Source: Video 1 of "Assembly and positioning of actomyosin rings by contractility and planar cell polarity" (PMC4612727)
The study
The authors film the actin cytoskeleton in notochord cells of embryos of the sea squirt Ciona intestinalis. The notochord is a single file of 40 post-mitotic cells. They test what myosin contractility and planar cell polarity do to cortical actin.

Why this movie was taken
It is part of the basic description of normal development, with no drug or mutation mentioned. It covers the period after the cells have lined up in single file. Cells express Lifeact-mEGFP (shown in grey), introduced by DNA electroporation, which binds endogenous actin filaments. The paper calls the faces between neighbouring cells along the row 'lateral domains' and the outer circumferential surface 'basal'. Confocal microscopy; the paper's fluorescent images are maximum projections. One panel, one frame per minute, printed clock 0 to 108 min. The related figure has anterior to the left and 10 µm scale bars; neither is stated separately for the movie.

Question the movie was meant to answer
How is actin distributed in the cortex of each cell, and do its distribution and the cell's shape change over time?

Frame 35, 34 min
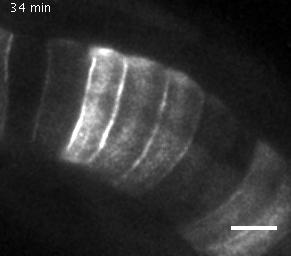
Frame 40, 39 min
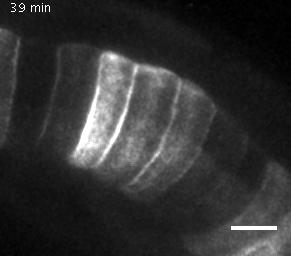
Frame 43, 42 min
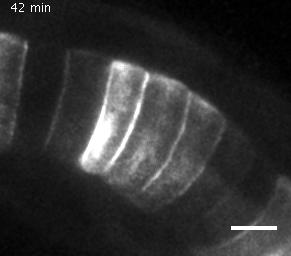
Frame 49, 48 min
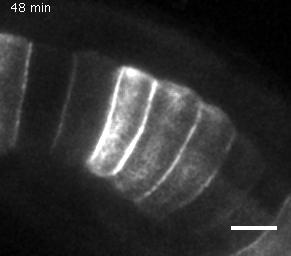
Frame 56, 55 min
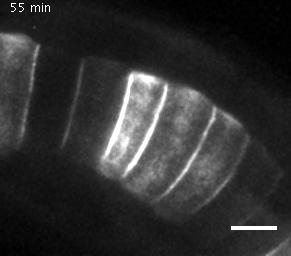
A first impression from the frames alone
Basal actin seems to relocate by dissolving at the boundary and re-forming near mid-cell, not by an intact band sliding. Dense masses build and break up against the outer boundary about four times up to 42 min. The last one breaks into loose patches at 43-48 min, and the densest zone is then just short of mid-cell by about 51 min; no comparably large saturated mass returns at the boundary. The frames show loss followed by patches at a new position, not one coherent band crossing the gap. Inference: the preferred site of assembly or retention may move while short-lived filaments follow it, which differs mechanistically from transport of a ring. Flow between one-minute frames could also explain it.

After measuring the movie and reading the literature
Actin fades at the front, stays mid-cell
In two sea squirt notochord cells measured through the whole shift, the actin band moves toward mid-cell mainly because actin beside the front face fades while actin at mid-cell stays about level; the paper already reports the front gap widening and actin turning over in about 90 seconds.

Two tests this idea needs could not be run: following labelled filaments, and a second movie of untreated relocation. All three other movies are drug-treated. What follows rests on two cells measured through the shift and a third from 30 minutes.

Sea squirt notochord cells carry a basal actin band that starts beside the anterior face and ends at mid-cell. The first reader proposed that at 42–55 minutes it dissolves at the boundary and re-forms near mid-cell.

Half of that holds. In the bright cell, saturated masses come and go, and none as large returns to the anterior zone between 45 and 73 min. Anterior signal falls in 2 of 2 cells: from 199 to 169 in the bright cell between 36–42 and 57–66 min, and from 135 to 96 in its neighbour, earlier, between 13–19 and 36–42 min. The posterior zone is level, so bleaching is not the cause.

The other half does not hold. Neither cell shows a matching rise at mid-cell (179 to 169, and 112 to 110, over the same periods). Where the last mass broke up, mid-cell signal fell as well. No cell of three shows a lapse of the band, whereas Video 3 falls to 0.08 of its start before a new ring appears. The band is broad and overlaps its old and new positions, and the bright cell had already shifted part of the way by 13–19 min.

Some measurements cut against a smooth shift. The bright cell moves in steps. Its band content falls by about 31% and does not recover before the restart at 74 min, so a conserved band simply sliding is a poor description too. I found no coherent texture drift, though very slow drift lies at the limit of that test. My fit of one moving band against two fixed sites failed its control and counts for nothing.

The paper already contains most of this. Its anterior gap is flat to about 35–40 min and then widens while the posterior border stays put. Central-ring actin turns over in 90 s, and its model moves a density peak through anterior polymerisation opposed by contractility. Filament speeds plotted there start at about 110 min, so flow during relocation itself is modelled, not measured.

Seen: anterior loss with a level mid zone, 2 of 2 cells, one embryo. Untested: whether assembly, turnover or flow causes it. Left as new is a small point about zone intensities and patch fluctuations. Low interest.

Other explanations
1) Dissolution at the boundary followed by re-formation near mid-cell, as the reader wrote it: about 8%. For: anterior loss in 2 of 2 cells, and the bright cell's last mass fades at 42–49 min before the centre rises. Against: no net mid-cell gain in 0 of 2 cells' favour, that is, neither cell shows it; no lapse in 3 of 3. Video 3, which really loses and replaces a ring, falls to 0.08 of its starting content. My two-site fit fitted slightly better in the bright cell (2.14 vs 2.25 in the window; ratio 1.11 over 30–73 min) but also in Video 2, a visibly sliding ring (1.11), so it is void in both directions.

2) One intact set of filaments sliding: about 5%. Against: no coherent drift in the window (best displacement 0 in the bright cell, −0.01 in the neighbour), while simulated slides of 0.01–0.06 cell length per minute were recovered; 90 s turnover in the central ring. Limits: real drift of about 0.01 per minute or less is at the resolution limit, and the simulation had persistent texture, which the real data mostly lack (correlation 0.12–0.18).

3) Viewing effects as the main cause (rotation, focus, projection, clipping): about 12%. For: masses occupy different circumferential positions and pixels are clipped. Against: seen in cell-based coordinates in both cells with a stable posterior zone.

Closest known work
Nearest: PMC4612727 (source, opened). Same cells, same movie. It reports the relocation, the anterior gap widening, fast turnover and a moving density peak in a model. What is left: the unnormalised zone intensities (anterior falls, mid level, 2 cells) and minute-scale patch fluctuations (1 cell), both small additions to its border plots.

- PMC3913557 (opened by keyword): central ring built by cortical flow, recovery half-time 54 s, movement continuous without oscillation. Equatorial ring only.
- PMC4417934 (opened by keyword): anterior myosin and planar polarity in these cells; no relocation sequence found in the passages read.
- PMC13042197 (opened by keyword): episodic detachment and recovery of sections of the basal ring at lumen stage; not relocation.
- PMC2654139 (opened by keyword): a disintegrating ring and actin incorporation at a new site in manipulated grasshopper spermatocytes.
- PMC9678364 (abstract only): treadmilling against contractility, simulated.

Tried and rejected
- Moving-peak versus two-site fits: cannot separate simulated broad bands, and favours two sites in Video 2, a sliding ring. Void.
- Texture drift: finds no drift and recovers simulated slides, but only with persistent texture and down to 0.01 cell length per minute. Weak evidence.
- Gaussian fits: unstable after 76 min in the bright cell and for several bins in the third cell (48, 54–60 min), where the width ran to its limit. Not used.
- Raw peak position: often pinned at the edge of the boundary signal.
- My first report compared Video 1 and Video 3 with different zones and bins. I repeated Video 1 with the same zone and 3-min bins. It also understated the fall in bright-cell content, now reported.
- First load script failed on an import.

